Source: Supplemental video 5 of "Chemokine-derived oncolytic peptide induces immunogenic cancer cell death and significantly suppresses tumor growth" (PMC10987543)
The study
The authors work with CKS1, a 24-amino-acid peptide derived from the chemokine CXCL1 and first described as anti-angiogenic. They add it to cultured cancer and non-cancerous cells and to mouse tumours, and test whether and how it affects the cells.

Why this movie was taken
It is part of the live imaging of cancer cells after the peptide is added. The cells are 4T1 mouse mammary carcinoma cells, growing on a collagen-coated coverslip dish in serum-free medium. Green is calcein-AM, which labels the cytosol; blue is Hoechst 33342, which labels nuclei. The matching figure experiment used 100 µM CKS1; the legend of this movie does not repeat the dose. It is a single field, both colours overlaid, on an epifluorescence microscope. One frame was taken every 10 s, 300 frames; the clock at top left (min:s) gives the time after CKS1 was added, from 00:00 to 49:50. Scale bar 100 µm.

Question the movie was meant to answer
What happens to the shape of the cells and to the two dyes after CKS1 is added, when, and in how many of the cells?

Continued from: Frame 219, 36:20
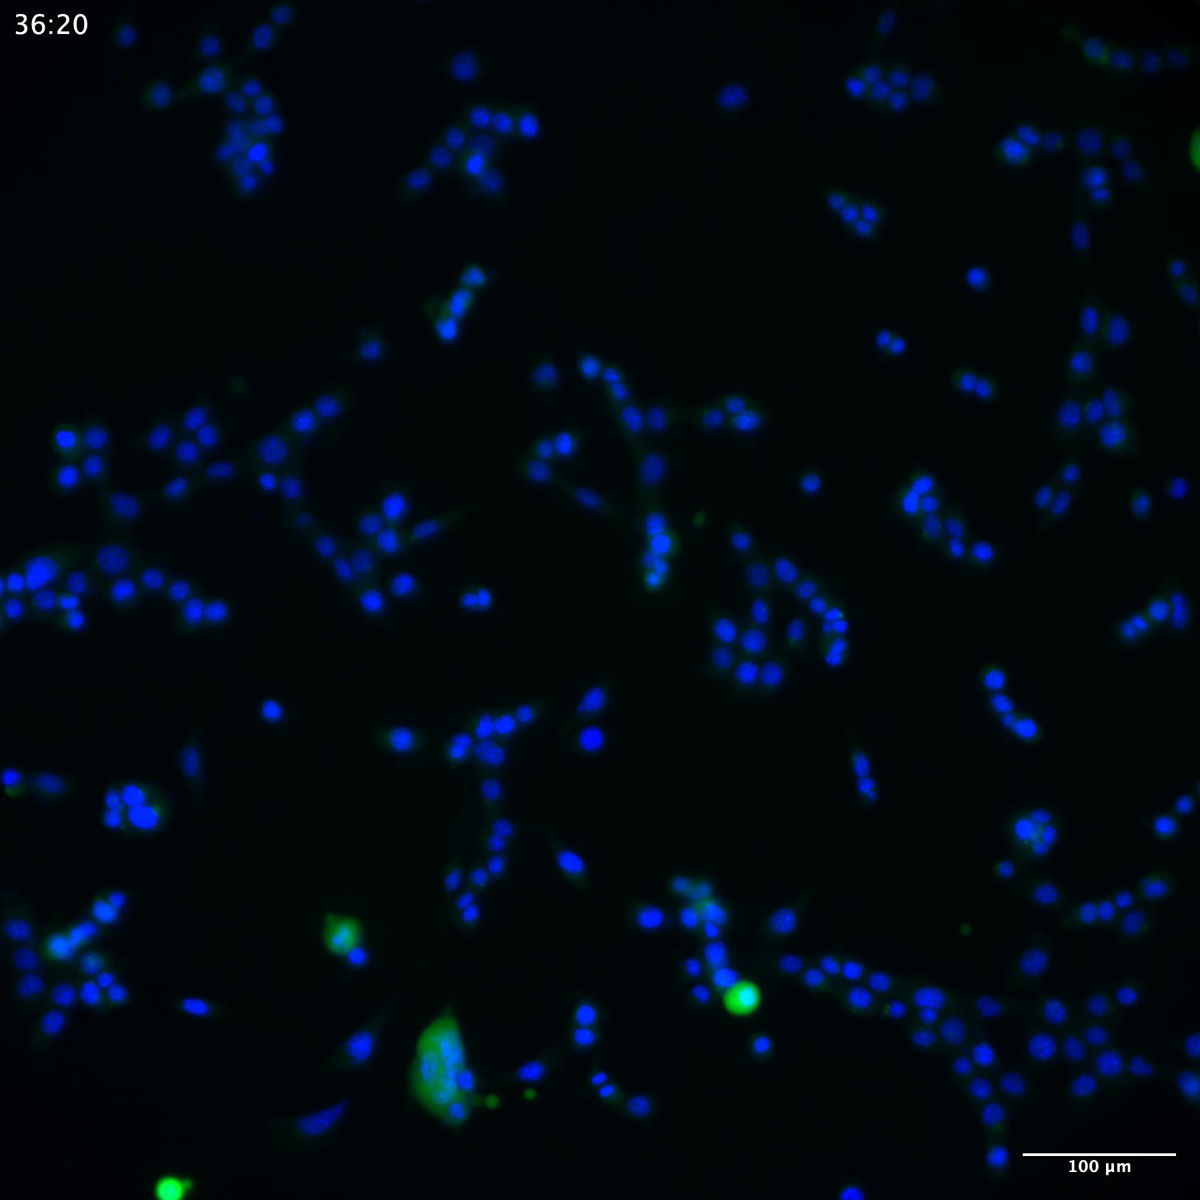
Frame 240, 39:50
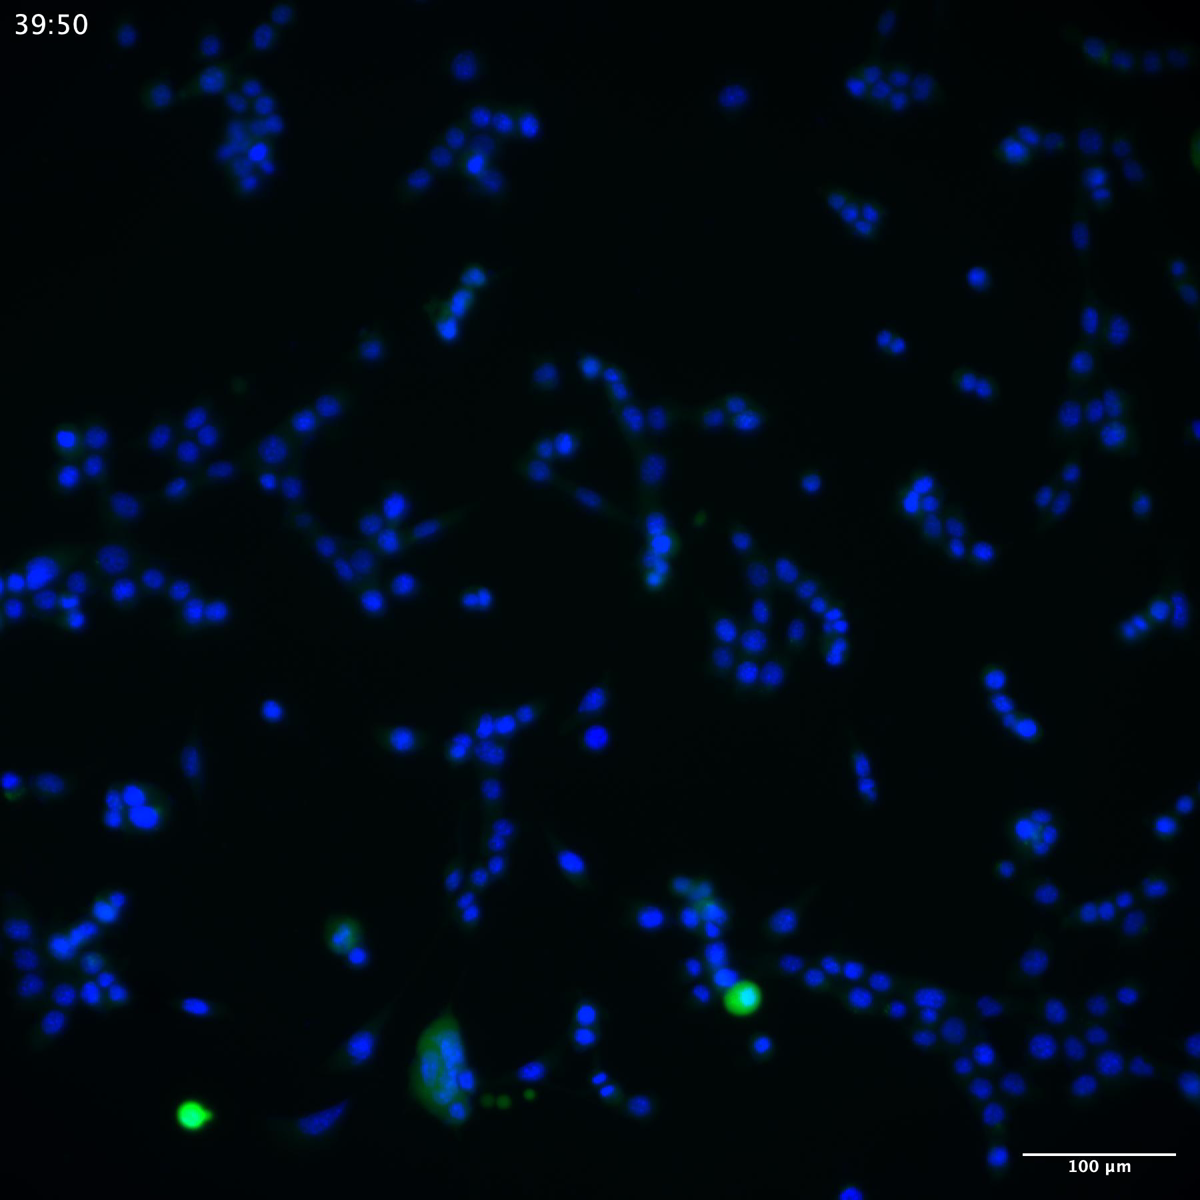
CKS1-induced rupture has nearly run its course, mainly because few 4T1 cells still hold dye to lose. The leaking round cell at lower left drains further until about 37:30, then keeps a faint residue. This biphasic loss probably means free calcein escapes first, while some stays trapped in organelles or sealed pockets. A cell at the right edge, only partly in view, fades from about 36:50 to roughly half by 38:40 and nearly dark by 39:50, the only likely new loss. The large lower-central clump loses another third of its calcein without a sudden drop, much faster than the slow fade shared by sealed cells earlier, so a slow leak is the better explanation. One attached round cell at the start of the lower-right cord stays bright, though display saturation could hide modest dimming.

The loose bright cell travels about 50 µm, and its bud changes direction as if it were rolling. A bare nucleus near the right edge drifts about as far, so flow rather than crawling explains both. Emptied cells keep whole nuclei in place, with no calcein recovery or late fragmentation, still suiting lytic death. Small dye-filled spheres beside the clump persist, supporting sealed blebs.

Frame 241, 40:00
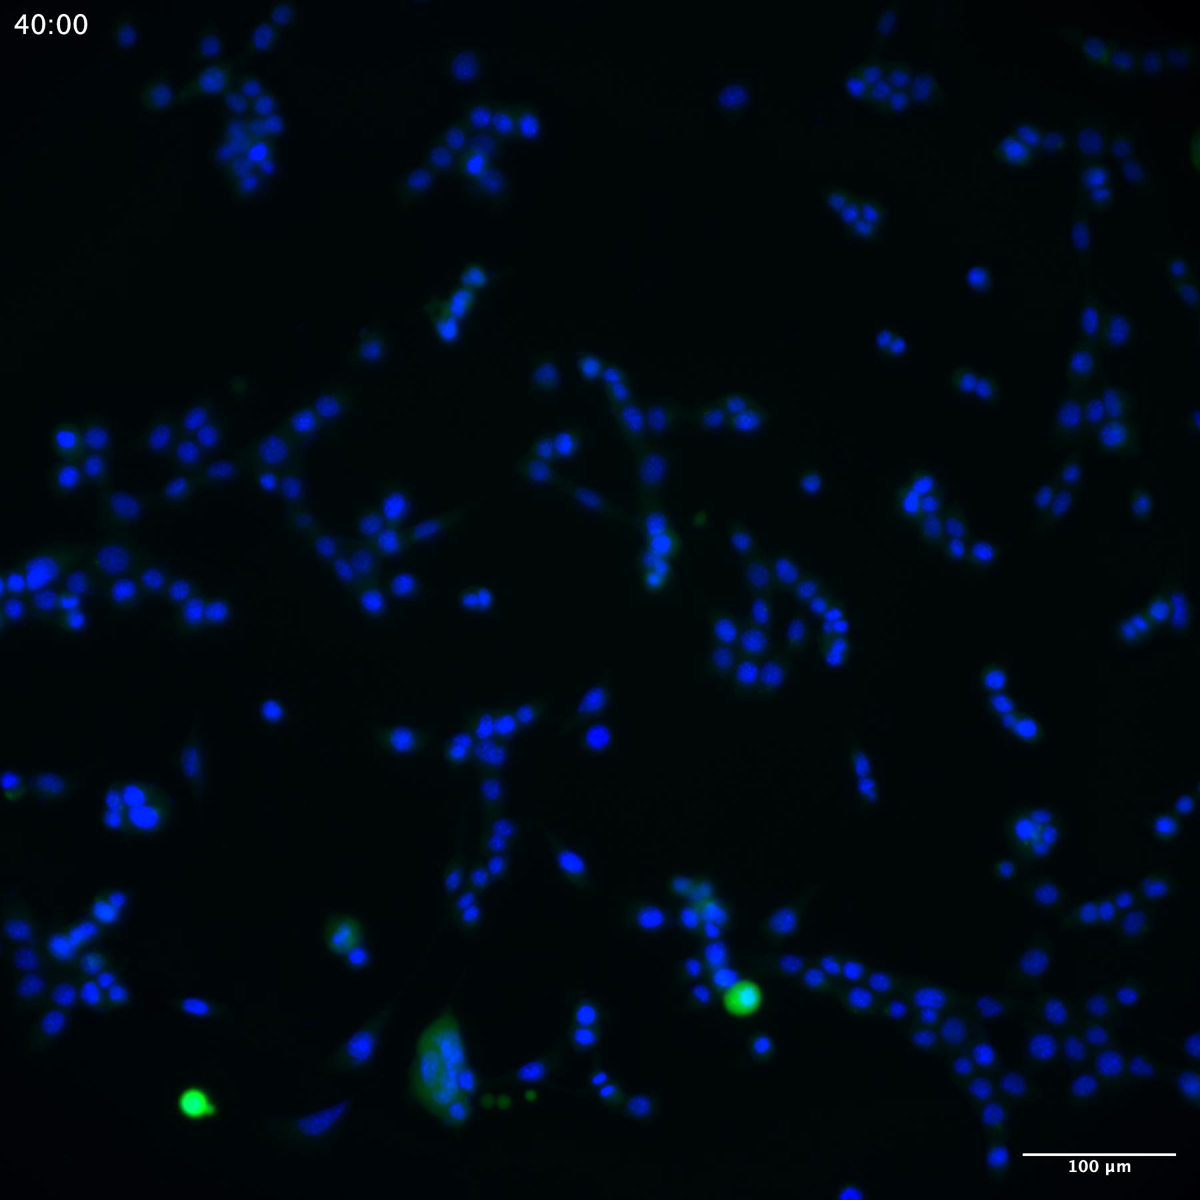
The 4T1 population is essentially unchanged across this step: no further cell empties abruptly and none regains calcein. The few remaining stores hold nearly steady, with the attached round cell still bright and the large lower-central clump still dim around its intact nuclei, so any leak there is too slow to stand out. The emptied cells keep whole nuclei in place, with no new fragmentation.

The loose bright cell has moved about 7 µm, roughly three times its recent step, and its bud has swung from its side to its lower flank. Another loose nucleus also jumps further than usual, as loose cells did at 25:00 and 30:00, so this is probably another pause in the recording, not a burst of speed. The rotation with displacement still suits a detached cell rolled by flow rather than crawling. It holds its calcein, so its membrane remains largely closed. The small dye-filled spheres beside the clump do not move with it, so they probably adhere to the collagen or to membrane remnants of ruptured cells.

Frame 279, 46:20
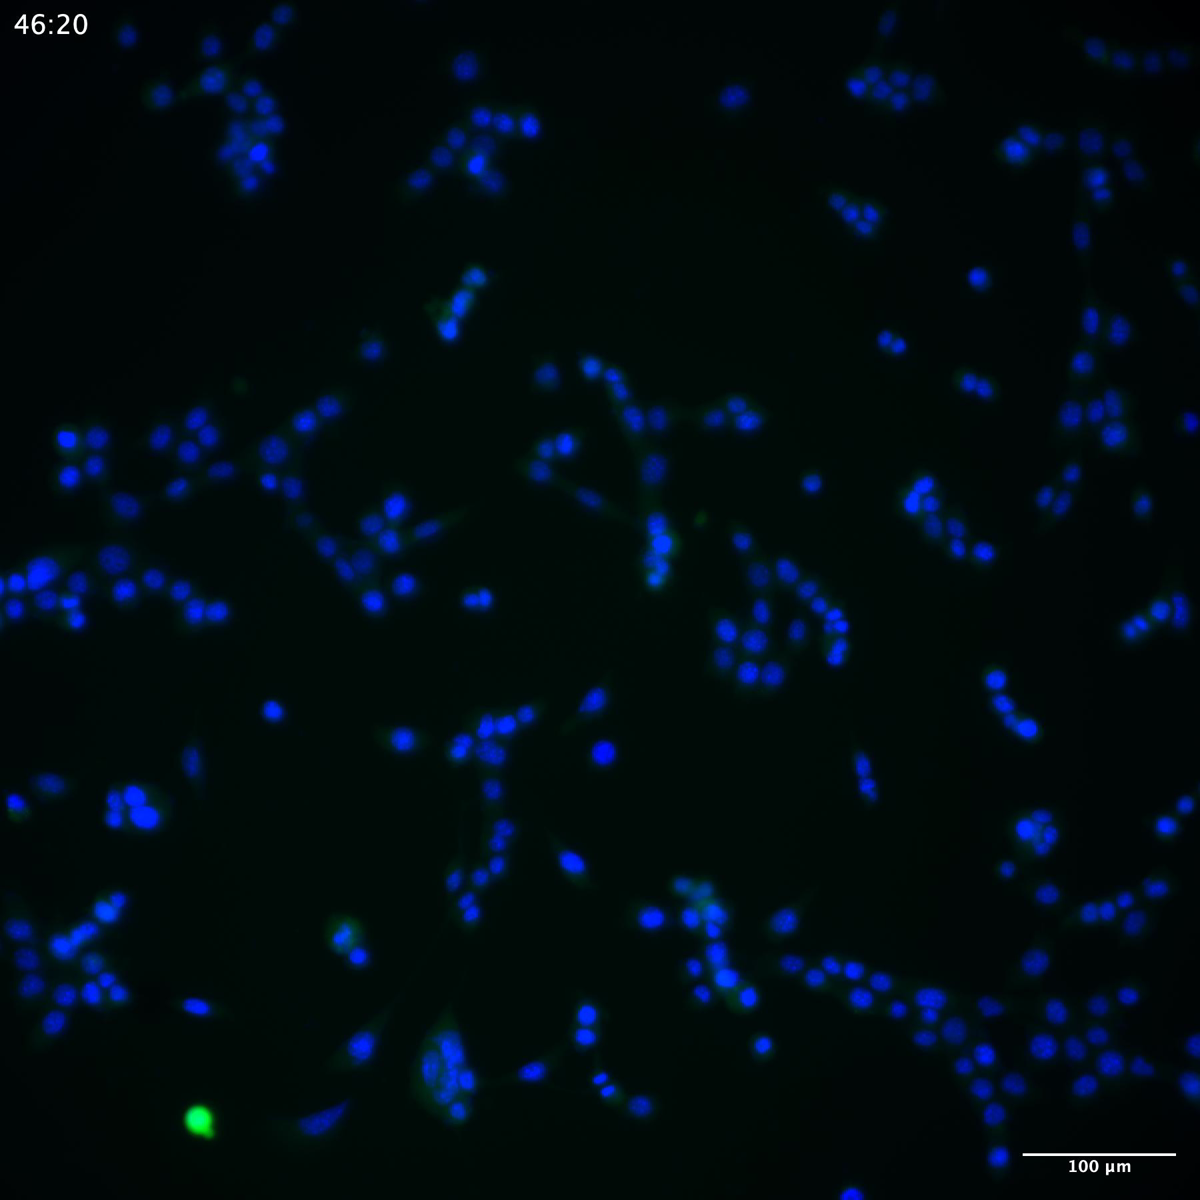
The last bright attached 4T1 cell in this field now ruptures, so the membrane failure after CKS1 reaches virtually every cell. This round cell, at the base of the short chain where the lower-right cord begins, is dimmer by 42:10 and empty by 43:10, leaving its nucleus whole and in place. Having held out for over 42 minutes, it was delayed rather than resistant.

The large lower-central clump keeps fading without a sudden drop, leaving only traces around its nuclei. It has lost about half of its remaining calcein in six minutes, which favours slow leakage over bleaching; the loose cell stays bright under the same light, although display saturation could hide modest dimming. The small spheres beside the clump also fade in place one by one, mostly by 43:10; they had persisted until now, so these sealed blebs probably leaked at last.

The loose cell drifts back on itself and ends only about 10 µm away, and a bare nucleus near the lower central chain shifts by a similar distance, suiting weak, uneven flow. The medium brightens faintly after about 44:10, perhaps from calcein carried in, since no visible rupture accompanies it.

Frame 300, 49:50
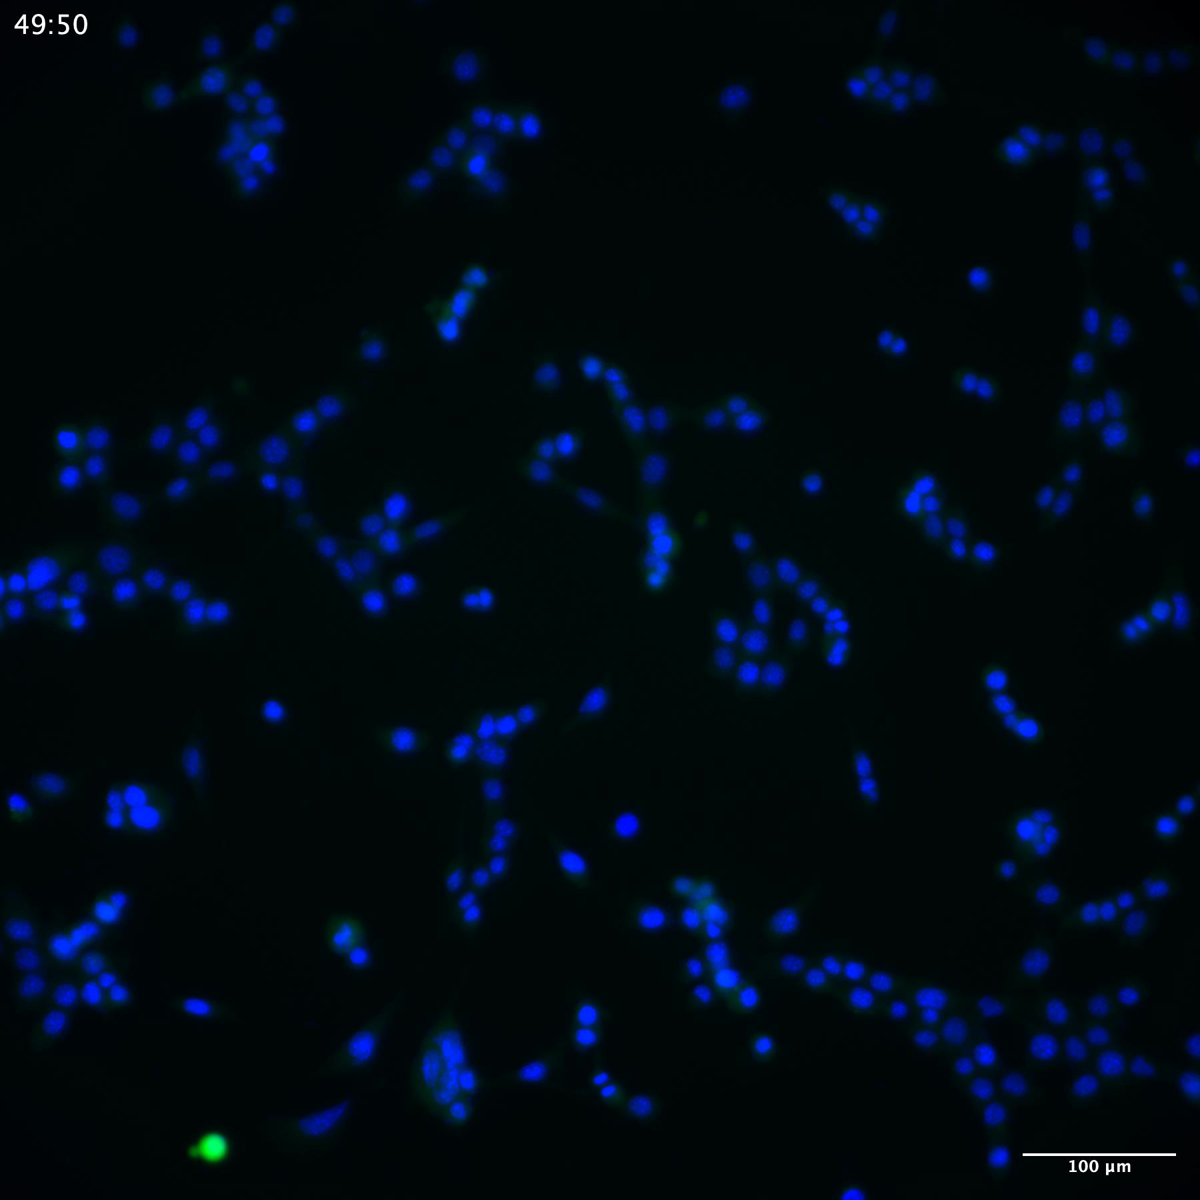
The attached 4T1 population has reached its end state. No stationary cell still holds bright calcein, none regains it, and the large lower-central clump keeps only traces around its nuclei. Persistent loss without refilling means the breaches were not usefully resealed, though with little calcein-AM probably left, dye alone could not show a late repair. Nuclei stay whole and in place, with no shrinkage or late fragmentation, which still favours lytic death.

The only movement is passive. One bare nucleus near the lower central chain glides about 50 µm past fixed neighbours, as a detached corpse would. The loose bright cell drifts about 20 µm while its bud swings from below to the side, again suiting rolling. It still holds calcein, but it drifted in with an unknown history, so it is not evidence of resistance. The medium's faint haze fades again, fitting dispersal of released dye.

Overall, losses began near 07:00, reached half by about 25 minutes and virtually all attached cells by 43. CKS1 is the likely cause, pending an untreated control.

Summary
Calcein stays in a living 4T1 cell only while the plasma membrane is closed, whereas Hoechst marks DNA whether or not the cell survives. For the first five minutes after CKS1, about 270 attached cells keep calcein, processes and outlines. Between 05:20 and 05:40 a flow surge removes loose cells, including the original dead ones, and the medium's glow falls by more than half, so liquid was probably added or mixed in. Calcein loss starts near 07:00 in an anchored spindle cell and in a clump shaken by the surge. Dye-filled blebs appear from about 10:00 and become widespread after 15:00, probably because the cortex weakens, water enters, or both. Cells then empty individually, typically in about a minute: about a third by 22:40, half by 24:50, 90% by 29:50 and 98% by 36:20. The last bright attached cell empties by 43:10. Nuclei stay whole and in place to 49:50, without calcein recovery. This pattern favours lytic membrane failure over classical apoptosis, though no death pathway was tested.

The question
The movie answers what happens and in how many cells clearly, when almost as clearly, but its cause only partly. Many cells bleb and balloon before rupture, while others, especially in the lower-right cord, empty with little shape change. Virtually every attached cell loses its calcein, leaving at most faint traces; nuclear Hoechst hardly changes and stands out because calcein has gone. Frames 00:00 and 04:50 show the intact population, 22:40 the blebs and mixed losses, 30:00 the few holdouts and 49:50 the end state. Loose cells jump about three times their usual step at five-minute joins such as 25:00 and 30:00, so short pauses are probably missing from the clock and apparent bursts there are unsafe. The surge also leaves the start of effective exposure uncertain. The paper's confocal movie of 4T1 cells with 100 µM CKS1 likewise shows blebs by about 13 minutes. Without an untreated or control-peptide field, CKS1 is the likely cause, not a proven one.

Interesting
1. Cells rupture after different delays, even touching ones, and over half of the lower-right cord still holds at 26:40. Peptide uptake, contacts or membrane repair could set each threshold. The variation is clear; its cause is a guess. In the paper's movie of labelled CKS1, dark cells fill abruptly and one by one, so entry could be such a threshold. Imaging labelled CKS1 and a second-colour leak dye in the same cells, with a dose series, would test the link.

2. Blebs usually drain with their parent, and one large balloon lost dye ahead of its parent, yet some small dye-filled spheres outlast emptied cells. Most balloons probably share the parent's cytosol and may be where it breaks, while a few seal off. I am moderately sure. A membrane dye with confocal bleaching of single blebs would test continuity, and osmotic protectants would test whether swelling drives rupture.

3. Leak rates differ from under a minute to many minutes: the large lower-central clump fades gradually without a sudden drop. Lesion size or partial repair could differ. Cells still sealed dimmed by only about a fifth between 06:00 and 25:00, so bleaching alone does not explain the clump. Entry of dextrans of graded size, with propidium iodide and a bleaching control, would estimate pore size.

